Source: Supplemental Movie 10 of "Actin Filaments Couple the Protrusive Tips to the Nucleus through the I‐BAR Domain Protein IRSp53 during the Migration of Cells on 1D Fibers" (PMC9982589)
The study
The authors grow U251 human glioblastoma cells on single suspended polystyrene fibres coated with fibronectin, and on flat surfaces, and test what IRSp53, an I-BAR protein that links the plasma membrane to actin, does in spreading, protrusion, force and migration.

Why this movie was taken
It belongs to a set imaging actin by lattice light-sheet microscopy in IRSp53-knockout cells expressing either GFP or GFP-IRSp53, on 135 nm fibres, 500 nm fibres or glass. The label here reads 500 nm fibre, IRSp53-KO + GFP-IRSp53 (knockout with the protein put back). One 3D view in a bounding box shows Halo-tagged actin, sparsely labelled with TMR, as a heat map (dark purple low, white high); the GFP signal does not appear to be shown. The fibre is not labelled; a black dashed line in the first frame may mark its axis, but this is not stated. The printed clock runs from 0 to 1 min 39 s. Scale bar 5 µm.

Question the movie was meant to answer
How does labelled actin behave over time at the leading edge of a cell on a fibre?

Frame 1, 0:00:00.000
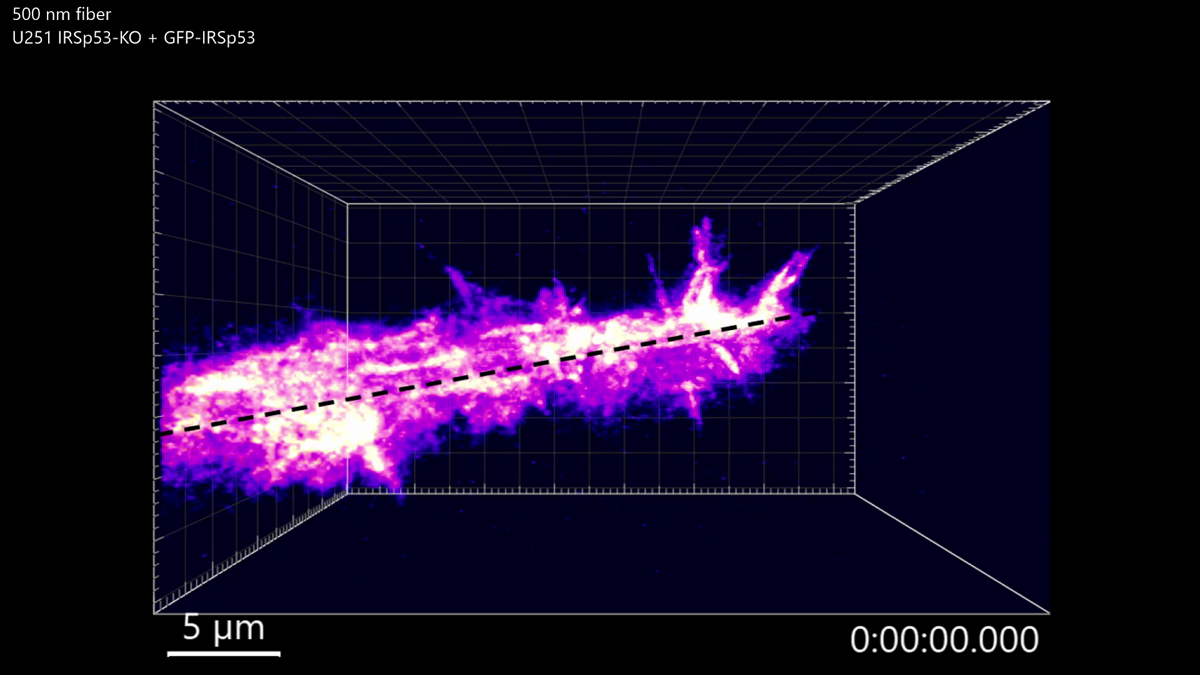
A U251 glioblastoma cell is extending along what is probably the 500 nm fibre, with the dashed line lying along its long axis. The cell pushes its membrane outward by adding actin monomers to filament barbed ends: branched networks drive sheet-like edges, and parallel bundles drive filopodia. In other cells, myosin II and membrane resistance carry this actin rearward. IRSp53 binds membrane through its curved I-BAR domain and, downstream of Cdc42 and Rac, recruits actin regulators such as WAVE, VASP and Eps8 through its SH3 domain. Here the protein has been put back into knockout cells, so the movie asks how actin turns over and moves at the front when membrane and cytoskeleton can be coupled again.

The cell is already polarised: a broad rear region, cut off by the imaged volume, narrows into a protrusion with a blunt, spiky front. Finger-like, filopodium-like projections a few micrometres long leave its sides and tip, and the two largest near the front rise from actin-dense bases, which suggests bundles rooted in the cortical network. Streaks parallel to the axis are probably longitudinal bundles. A dense patch farther back feeds a short lateral spike, possibly an adhesion or contractile site. A single time point cannot show which structures are growing, retracting or flowing.

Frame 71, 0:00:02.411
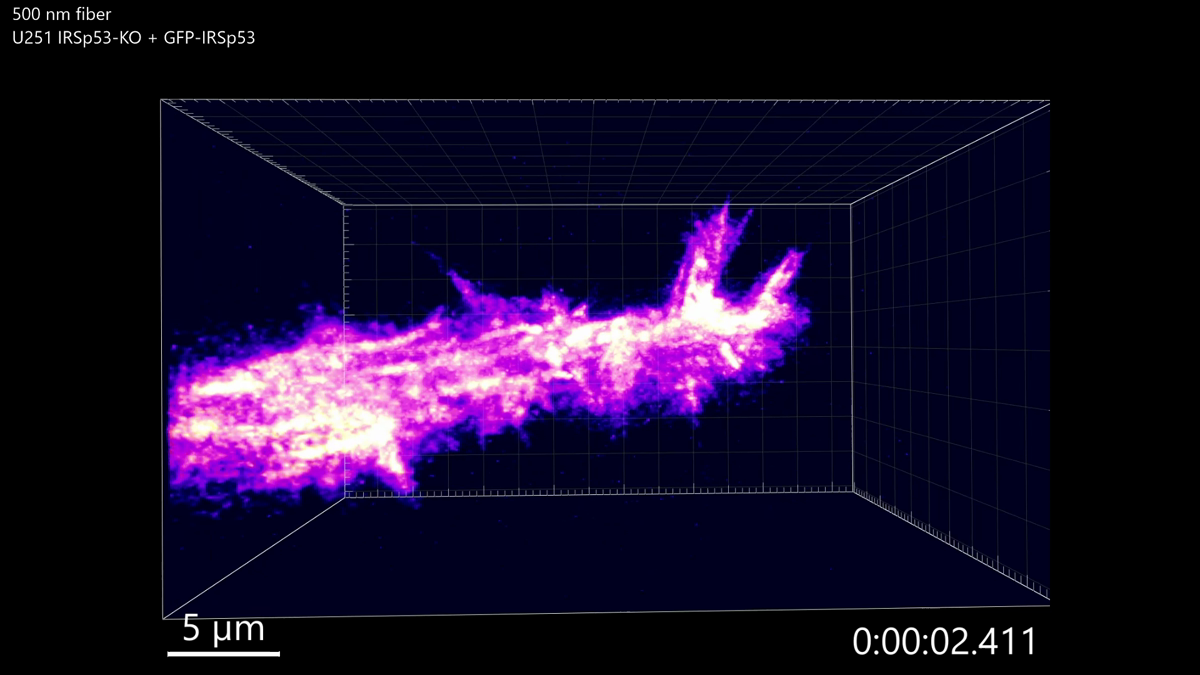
The front of the cell is widening its largest lateral protrusion within 2.4 s. The view turns by less than 2° over this time, so the change is the cell's own movement. What looked like a narrow finger on a dense base becomes a broader, ribbed sheet with two pointed tips, and the thin filopodium just behind it leans forward and is drawn into the sheet's rear edge. Ribs joined by fainter actin would fit bundles embedded in a branched network. The widening, over a micrometre, is fast for polymerisation alone, so the likelier explanations are a thin sheet turning its own face, or filopodia swinging together and overlapping, rather than new assembly.

The actin-dense base persists, as do the front finger, the short oblique bundle below it, the rear patch with its spike and the longitudinal streaks. These structures therefore outlast a few seconds, but that does not show whether their monomers are turning over. Neither net advance of the front nor rearward flow can be established from this pair.

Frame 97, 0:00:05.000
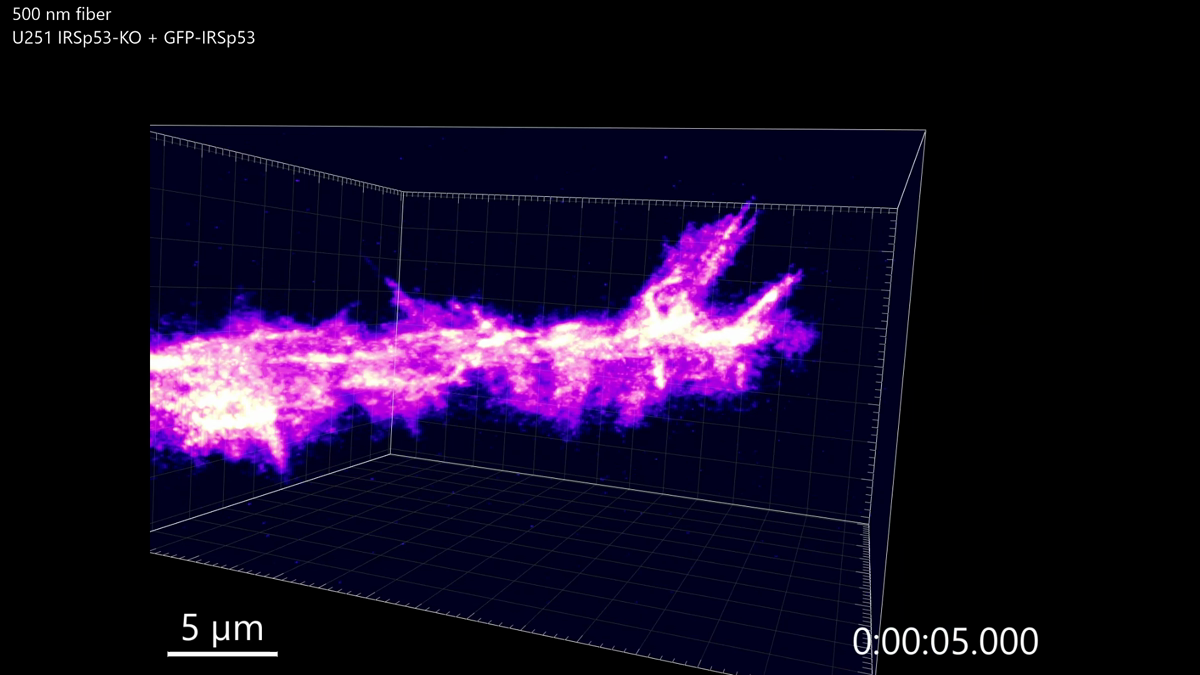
The front's largest side protrusion is probably a thin actin sheet stiffened by bundles, and over this interval it may also be swinging forward. While the view is nearly steady, its two tips shift up to about a micrometre toward the cell front in roughly 2.4 s, whereas the neighbouring front finger hardly moves. That is too fast for tip polymerisation alone, but would fit bundles pivoting at their roots; a slight turn of the view could contribute.

The clock then holds at 5.000 s while the volume turns, so the later change is viewing angle only. Turned, the protrusion shows a broad, weaker actin field between ribs, which strengthens the sheet reading, and its dense base resolves into diverging bundles around an actin-poor gap.

The front finger, mid-cell filopodium, longitudinal bundles and rear spike all persist, with no clear net advance of the front. Sustained rearward flow still cannot be read from this interval.

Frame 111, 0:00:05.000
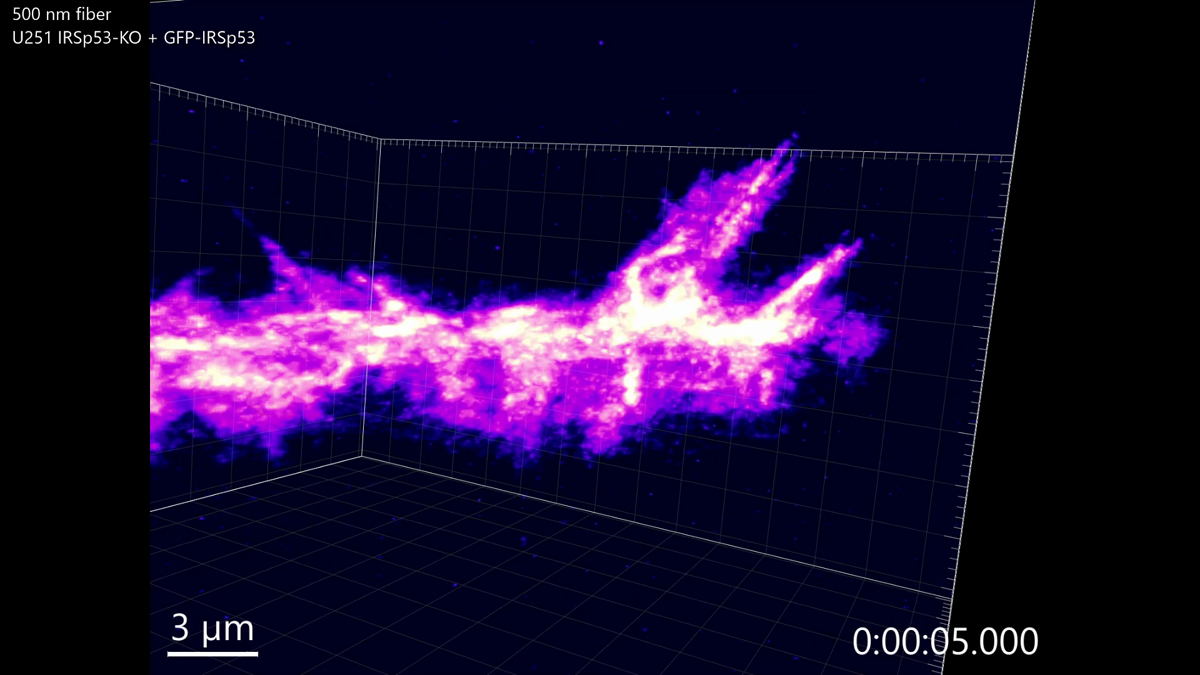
The cell did not change over this interval: the clock stays at 5.000 s while the view turns and moves closer, so nothing here is growth, retraction or flow, and the rear patch has simply left the view.

The closer look does clarify how the front is built. Actin is densest along the cell's axis and at the roots of the two large front protrusions, where bright strands curve around the actin-poor gap. This suggests that protrusive bundles merge with the axial ones, a layout that could pass force between them. On the opposite flank, short transverse ribs cross a dimmer, ragged-edged sheet, probably small bundles within a branched network. The mid-cell filopodium leans rearward and thins into a faint distal thread, consistent with fewer filaments toward its tip, although it could also be a retraction fibre. Beyond the front finger, the leading tip is a small lobe with much less actin. Whether it is advancing needs later time points.

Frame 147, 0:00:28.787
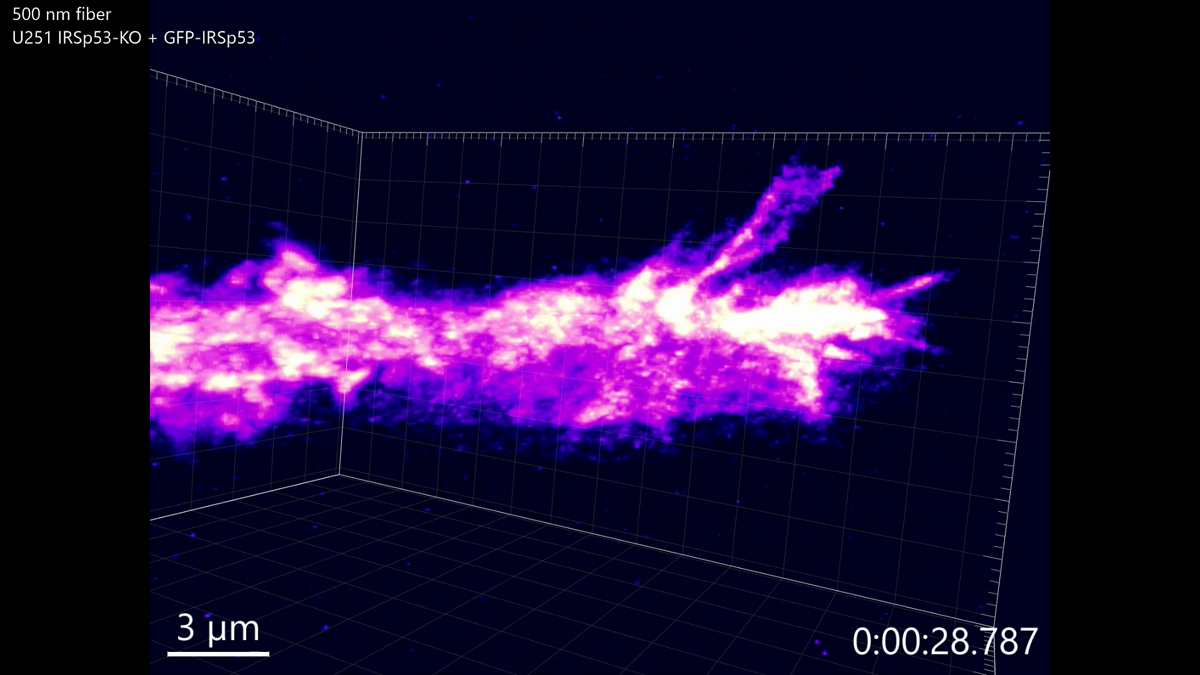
The front of the cell is remodelling, narrowing one thin sheet to a stalk while packing actin into its leading end. Between about 10 and 25 s, the large side protrusion loses its rear tip and the web between its ribs, and the actin-poor gap at its base closes. A narrow two-stranded stalk remains, as if bundled filaments outlast the branched web, although part of the sheet may have folded onto them.

The front finger swings toward the cell's axis and dense actin fills in around its base. The area of dense actin at the front grows by roughly three quarters between 7 and 29 s, while its forward limit moves only about 1 µm. The outermost tip also gains about 1 µm by 14 s and then stops, so this is mainly reinforcement of existing protrusion, by polymerisation, bundles merging, or both. Short spikes now stand at the front, and the dim leading lobe is hidden behind them in this view.

The mid-cell filopodium shortens into a dense ridge. On the opposite flank, one bright rib stays nearly in place until about 18 s before fading, which argues against fast rearward flow there, and another brightens nearer the front. IRSp53's contribution needs the knockout comparison.

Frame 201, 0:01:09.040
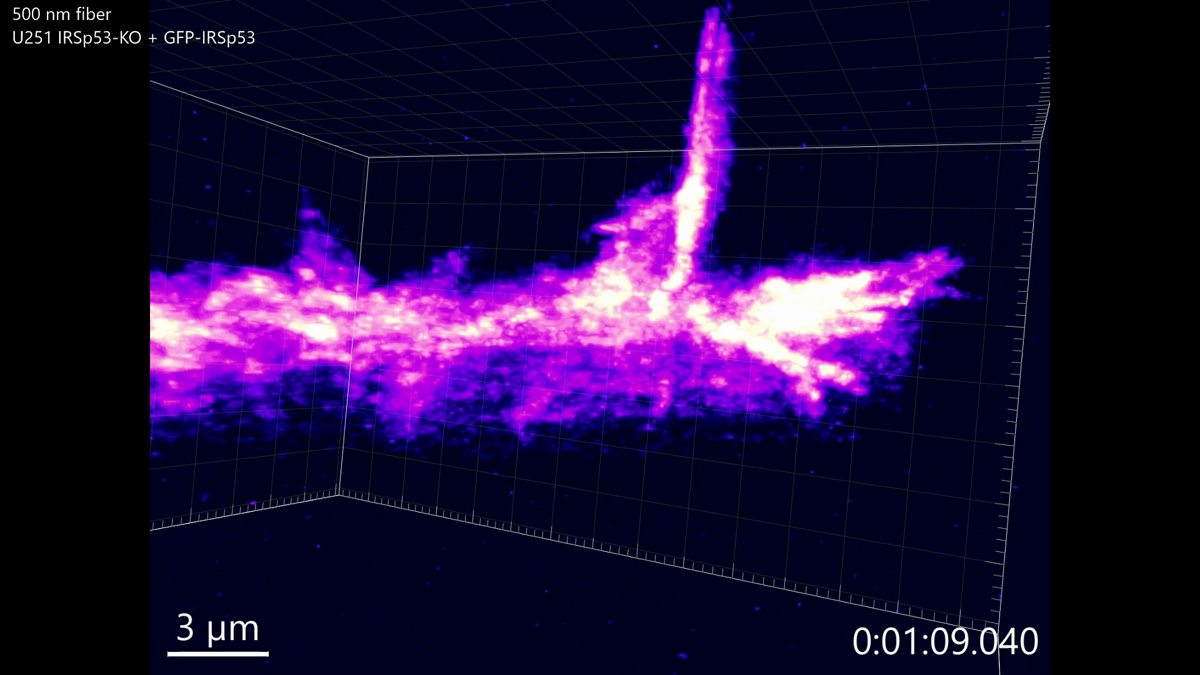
The cell's large side protrusion is swinging on an anchored root, while the front holds its ground. It rises from leaning forward to upright by about 40 s and stays near upright until about 54 s. It then swings down to about 70° from upright by 62–65 s, mostly sideways, toward the side away from the dim lobe; the oblique view makes this look like a strong rearward lean. By 69 s it has risen again and leans forward. Its tip covers about 6 µm in those last 7 s, too fast for polymerisation, so it bends or is turned at its root by a force the label does not report. Cells on suspended fibres are known to put out lateral 'twines' that swing freely until they touch a neighbouring fibre (PMC7374753), and this protrusion behaves like one. Its actin signal rises by 47 s, then dims distally, so bundle compaction or a sheet turning edge-on fits as well as assembly. Until about 54 s its flat end lies at the edge of the imaged volume, so growth is unmeasurable.

A web with a rearward spike now flanks the root, perhaps part of the earlier sheet folded aside.

Ahead, the thin finger becomes a thick bundled wedge and an oblique bundle forks beside it; the view turns only a few degrees, so the fork is real. The leading tip advances little, suggesting reinforcement or balanced assembly and loss. Farther back, a short spike rises near the former dense patch. Flank ribs change too much to measure flow.

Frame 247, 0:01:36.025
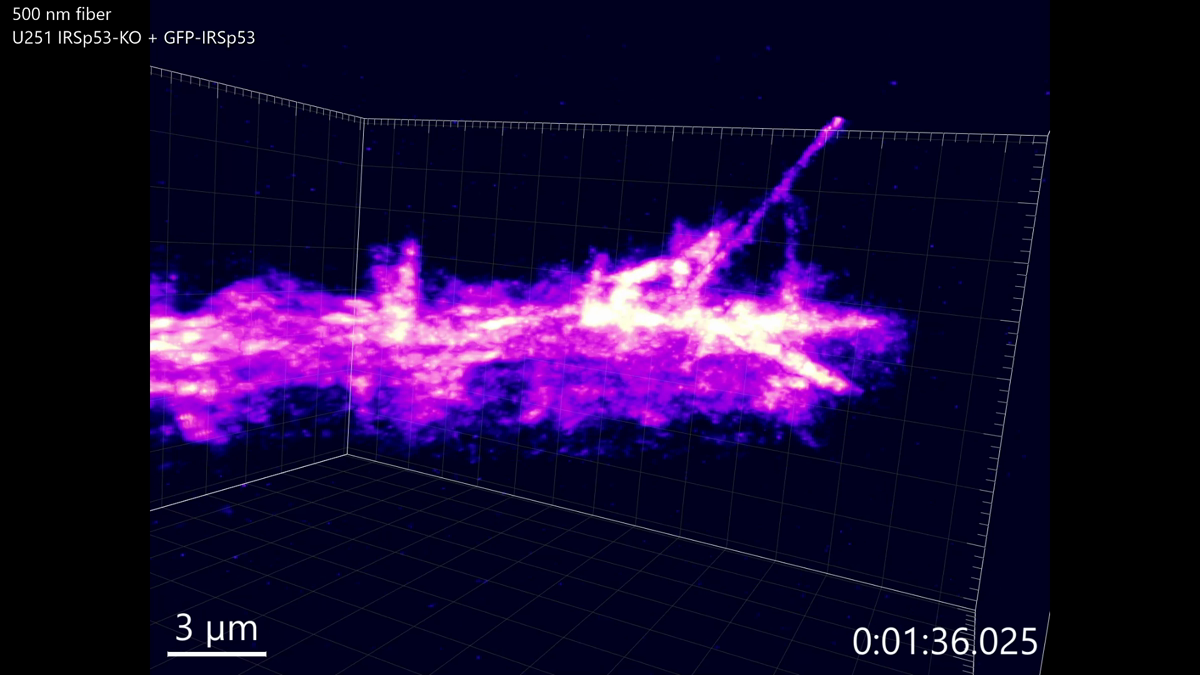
The cell throws its long side protrusion forward over its front to the dim lobe's side by about 74–76 s, then leaves it there while it loses most of its actin and becomes a thin filopodium. It leans forward over the front at 73 s, looks short at 80 s only because it points along the line of sight, lies low over the front by 84 s, tilts up from about 95 s and stands nearly upright at 98 s. Its length stays about 8.5–9 µm from 74 to 95 s while it thins and dims, as though a core bundle outlasts the surrounding network. The view turns only a few degrees. Free filopodia can rotate by twisting their actin core, which depends on myosins V and X (PMC8960877), but at under about 1° per second, far slower than this throw, so its drive is unknown.

At 84 s the protrusion crosses the front finger. Afterwards a faint thread joins them as the finger shrinks to a short spike. The root web folds into an arched ruffle, and a dense column rises mid-cell. The area of dense actin at the front falls by more than 60% between 73 and 95 s, while mid-cell signal hardly changes, which points to local disassembly or dispersal rather than bleaching. The leading tip gains no lasting ground.

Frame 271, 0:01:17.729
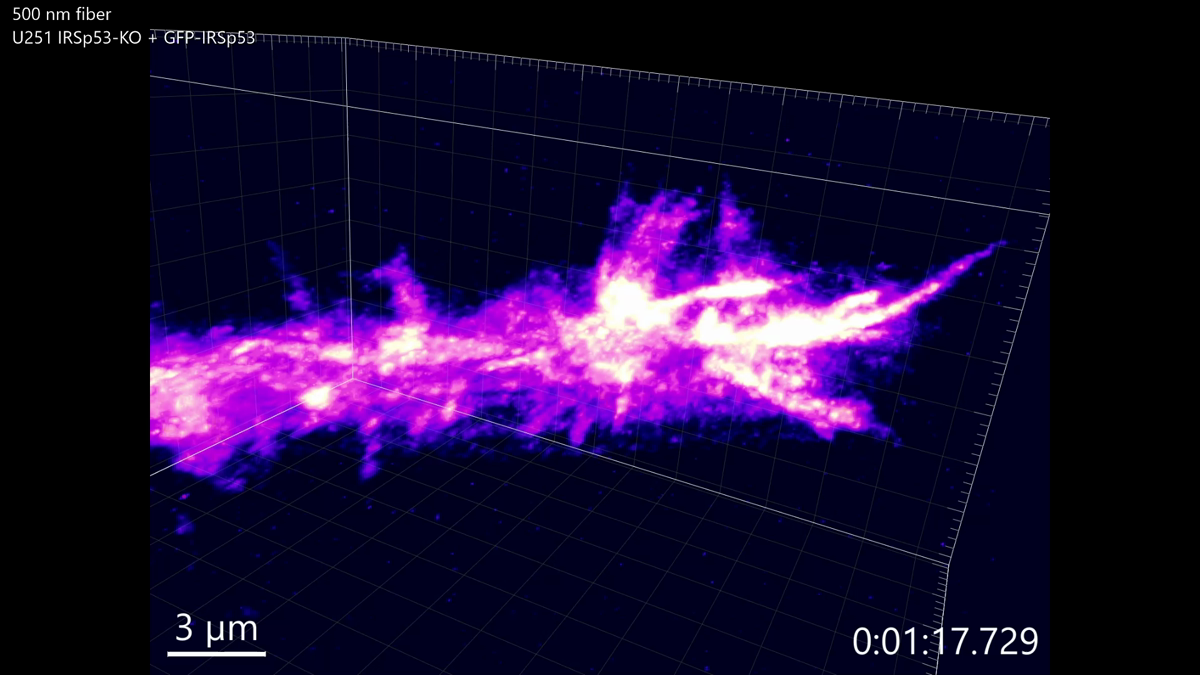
The movie now replays backward: the clock falls from 96 to 78 s, so this is no reversal by the cell, and I describe events in true order. Between 78 and 85 s, the cell withdraws or swings back its front finger. A tapering bundle reaching about 3 µm past the dim leading lobe at 78 s rises and shortens by 81 s, and by 85 s its tip meets the long side filopodium. The tip moves nearly 5 µm in 7 s, so pivoting, pulling or foreshortening must add to any disassembly.

From 85 to 96 s, the finger's distal part thins while still meeting the filopodium. The thread joining them is therefore best read as the drawn-out, actin-containing remnant of this finger. The two strands meet at one point in views about 90° apart, so they truly touch; whether their membranes adhere or fuse is only a guess.

Over the same period, the tall root web sinks into the arched ruffle while its dense base persists, fitting folding or loss of the branched network, with some effect of view tilt. The front repeatedly extends and loses fingers without clear net advance.

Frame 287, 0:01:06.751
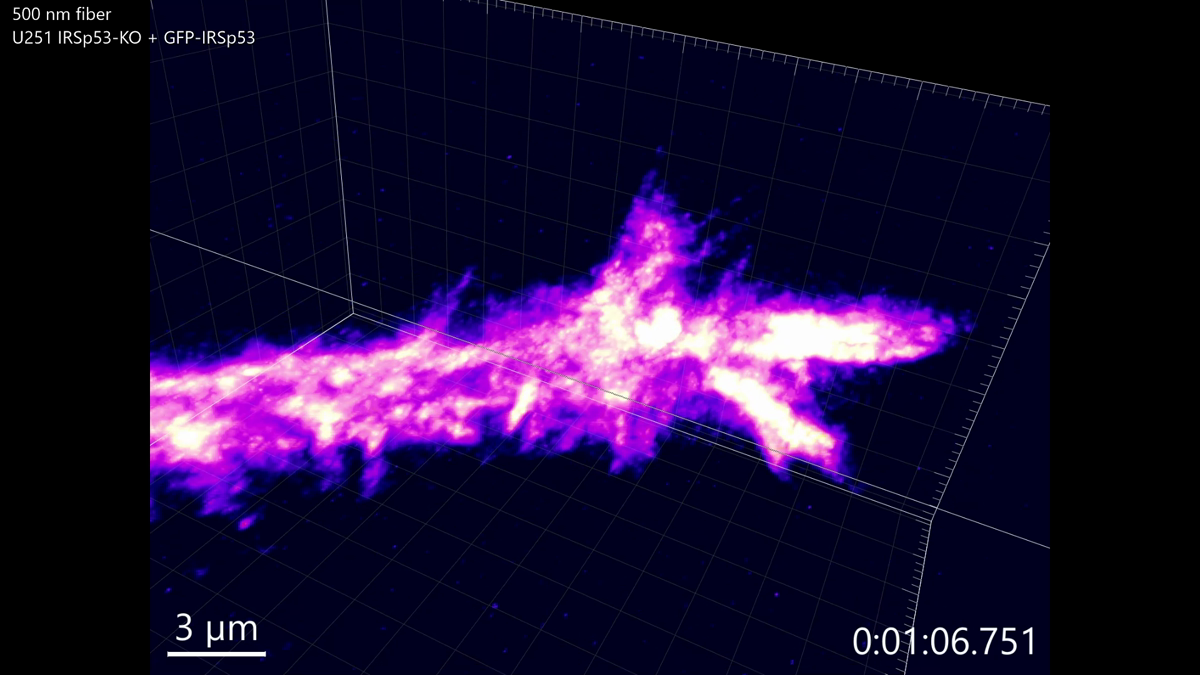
Read in true order, since the replay is still running backward (67 to 78 s), the cell flings its side protrusion from one side to the other while its front narrows from a broad wedge to a finger. At 67 s the protrusion is missing in profile, where a bright round spot near its root suggests it is seen end-on, pointing away from the dim lobe. It stands up and forward by 70 s, then swings down on the lobe's side by 74–78 s as a slender bundle. Its tip covers roughly 12 µm between 70.5 and 74 s, a turn of almost 100° at its root, at speeds beyond polymerisation.

The leading wedge is thick and blunt at 67 s. By 70 s it tapers, and by 74–78 s a thin, upward-bent finger remains. Its tip gains only about 1 µm along the cell while the wedge around it recedes, so most of its free length is exposed by thinning rather than new growth. A crosslinked core probably outlasts the looser network, though the view also tilts.

The oblique bundle dims while the wedge core stays bright, suggesting local filament loss or a changed angle rather than bleaching. Mid-cell, a thin spike becomes a denser column.

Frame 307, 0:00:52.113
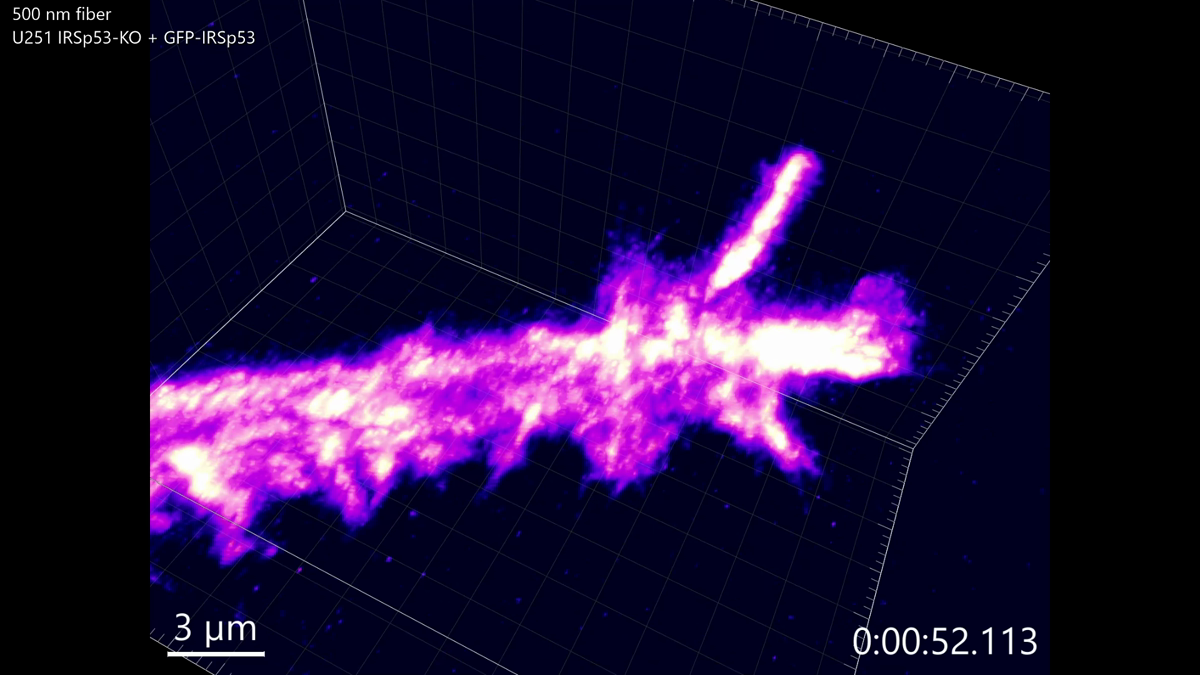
In true order, since the replay runs backward (52 to 67 s), the cell swings its side protrusion down from its root as a stiff, actin-dense rod. At 52–54 s the rod stands within about 20° of upright, with a hooked tip by 56 s. It is a little over 50° down by 59 s and about 70° down by 62–67 s, on the side away from the dim lobe, where this view foreshortens it to a round spot. The forward and rearward leans seen here come partly from looking down on a nearly upright rod. Its tip covers about 3–4 µm in each 3–4 s step between 52 and 59 s, near 1 µm/s, far beyond polymerisation. A dim neck below the shaft at 52–56 s could be a flexible hinge; what turns it is not reported by the label.

The oblique bundle thickens and brightens while the blunt leading wedge tapers forward by roughly a micrometre, suggesting local assembly or bundling. The root web rises as the opposite flank shortens, so view tilt (about 20°) probably contributes.

